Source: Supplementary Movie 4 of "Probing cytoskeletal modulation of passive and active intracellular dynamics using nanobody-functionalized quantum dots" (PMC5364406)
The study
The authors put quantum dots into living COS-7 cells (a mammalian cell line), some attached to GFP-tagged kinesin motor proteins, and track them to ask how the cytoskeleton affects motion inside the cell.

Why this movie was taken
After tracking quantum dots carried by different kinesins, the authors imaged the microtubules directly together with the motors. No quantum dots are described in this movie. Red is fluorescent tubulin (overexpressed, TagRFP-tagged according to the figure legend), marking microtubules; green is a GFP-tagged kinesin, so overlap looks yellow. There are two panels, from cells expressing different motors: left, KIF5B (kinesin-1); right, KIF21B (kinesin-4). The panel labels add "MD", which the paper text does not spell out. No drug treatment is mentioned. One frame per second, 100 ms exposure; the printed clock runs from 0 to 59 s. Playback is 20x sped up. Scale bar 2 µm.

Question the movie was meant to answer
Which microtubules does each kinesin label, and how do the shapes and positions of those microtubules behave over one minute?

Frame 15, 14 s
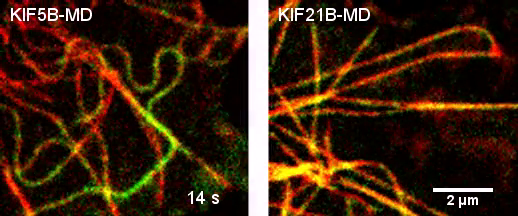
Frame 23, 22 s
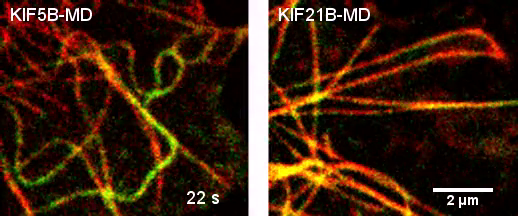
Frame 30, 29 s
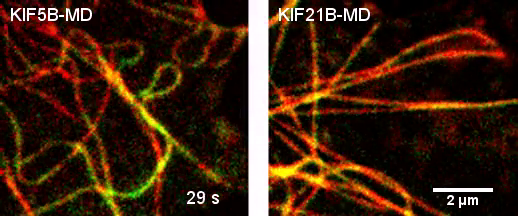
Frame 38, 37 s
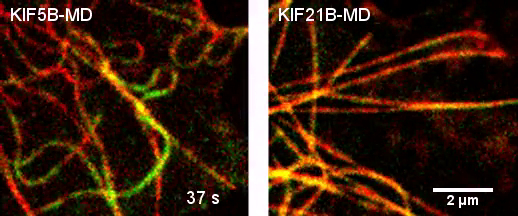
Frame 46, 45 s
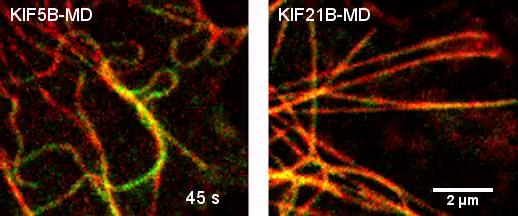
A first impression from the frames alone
The linking limb folds onto the bundle and leaves a hook whose end briefly looks free: zippering or breakage of a strongly bent track. Seen: the link between arch and loop approaches the bundle over a few seconds and stops being separately visible by about 28 s. The arch becomes a hook whose lower end appears to stop short of the bundle around 30 s and touches it again by about 32-34 s. Inference: the limb may have zipped onto the bundle as the notes propose, but a free-looking hook end fits equally well with the microtubule having snapped at a tight bend, with one part joining the bundle. The two readings imply very different mechanics: reversible capture versus damage of the lattice by force.

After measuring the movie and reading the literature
Curved microtubule lies down onto bundle, likely unbroken
In one cell expressing the motor kinesin-1, part of one looping microtubule folds down against a neighbouring bundle over about ten seconds; its end looks free for two frames, which is more likely a dim stretch than a break, though a break cannot be ruled out.

In the KIF5B panel one strongly curved microtubule leaves the bundle, makes an arch, dips, and rises into a loop that returns to the bundle. The first reader saw the dip fold onto the bundle, leaving a hook that briefly looked free, and asked whether the strand zippered or snapped. The movie cannot settle this directly: the strand is not resolved inside the bundle and no new ends are marked. What follows rests on one event in one cell.

The fold is real. The link is separate to frame 23, touches the bundle at 24-25, and is gone as a separate line by about 28. Green KIF5B signal in the covered stretch doubles, from 27.5 to 56-62, and stays high; the next stretch upward gains later, and the stretch above that does not gain. The edge of the gain travels about 1.2 um, in the same direction as the foot of the hook and within 0.3 um of it. This is what a strand lying down progressively should do.

Some measurements do not help that reading. Tubulin signal rose only for a while and the bundle is partly saturated in red; green also rose below the junction. Traced length was not constant, growing from 6.4 to 7.6 um.

The free-looking end is seen in frames 31 and 32 only. A neck joins hook and bundle in frame 30 and the limb is continuous in frame 33. In those two frames the signal cannot be told from pooled empty areas, and they fall exactly at the event, which leaves room for a break. But the hook's upper limb shows equal dropouts in 9 of 30 frames, so a faint moving filament in one optical plane is enough to explain it. The hook keeps its shape for the next 27 s, while two free ends elsewhere in the movie recede.

I put continuity at about 82% and breakage at about 11%. 'Zippering' describes geometry here; adhesion, capture and the driving force are untested.

The source paper already draws this. Fig. 3f traces this same microtubule as one line round the hook, along the bundle and into the loop, although the text says only undulation-like motion. Bending against pinning points and rare breakage of looping microtubules are published. The two other movies opened could not test it. What is left as new is the timing and a two-frame dim stretch, so interest is low.

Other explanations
(a) Breakage at the tight bend, parts then lying on or touching the bundle: about 11%. For: the two dim frames coincide with the event at a strongly bent place; a break hidden in the bundle is invisible; length trace cannot exclude it. Against: neck one frame earlier, contact one frame later; hook does not straighten or shrink in the next 27 s. Two free ends elsewhere in the movie do recede: the straight microtubule at lower right, frames 44-58, and a KIF21B limb, frames 34-60. A captured or stable new end would not have to recede, so this is supportive only.
(b) Overlap in projection or slight defocus with no real contact: about 5% as the whole explanation, and with noise a likely cause of the dim frames. Against as the whole: alignment persists for about 25 s.
(c) New KIF5B loading or general green rise on the bundle with no strand joining: about 2%. For: red gain not lasting, green rise also at s=80-100. Against: link disappears just as the local gain begins; stretch above does not gain.
(d) Splice or bleaching artefact: no sign.

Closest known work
Nearest: PMC5364406 (source, opened), which traces this very event as one continuous microtubule. Left as new after it: only the timing of the fold and the two-frame dim stretch.
PMC4790857 (opened by passages): LLC-PK1 bends formed by tangential transport toward transient pinning points, mainly dynein; similar kind of slack-driven bending; no laying onto a bundle in the passages read.
PMC13159159 (opened by passages): buckling and looping microtubules in PtK2 cells, rare breakage at high curvature including a looping one; in vitro breakage by kinesin-1. So breakage is a known event, not shown here.
PMC9730755 (opened by passages): in vitro kinesin-1 bundles bending, buckling and merging, with depletant; different system and scale.
PMC10918088 (keyword passages only; abstract): kinesin-1 shaft damage; no comparable shape event found.
PMC3038072: not in the open collection.
No hit in 10 title/abstract searches described a looping interphase microtubule laying itself onto a bundle; this does not show that none exists.

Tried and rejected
Column-wise dropout count: too permissive; it scored frame 32 as intact. First empty windows for the best-line test overlapped the bundle; replaced in a check. Red channel as proof of an added strand: inconclusive. Calibrating the gain as one microtubule: gain about 30, one free limb 14-25 in a similar but not identical window, so not claimed. Contour growth as proof of sliding: not claimed, trace ends are not fiducial marks. KIF21B hairpin used only as a contrast; whether it broke was not settled.

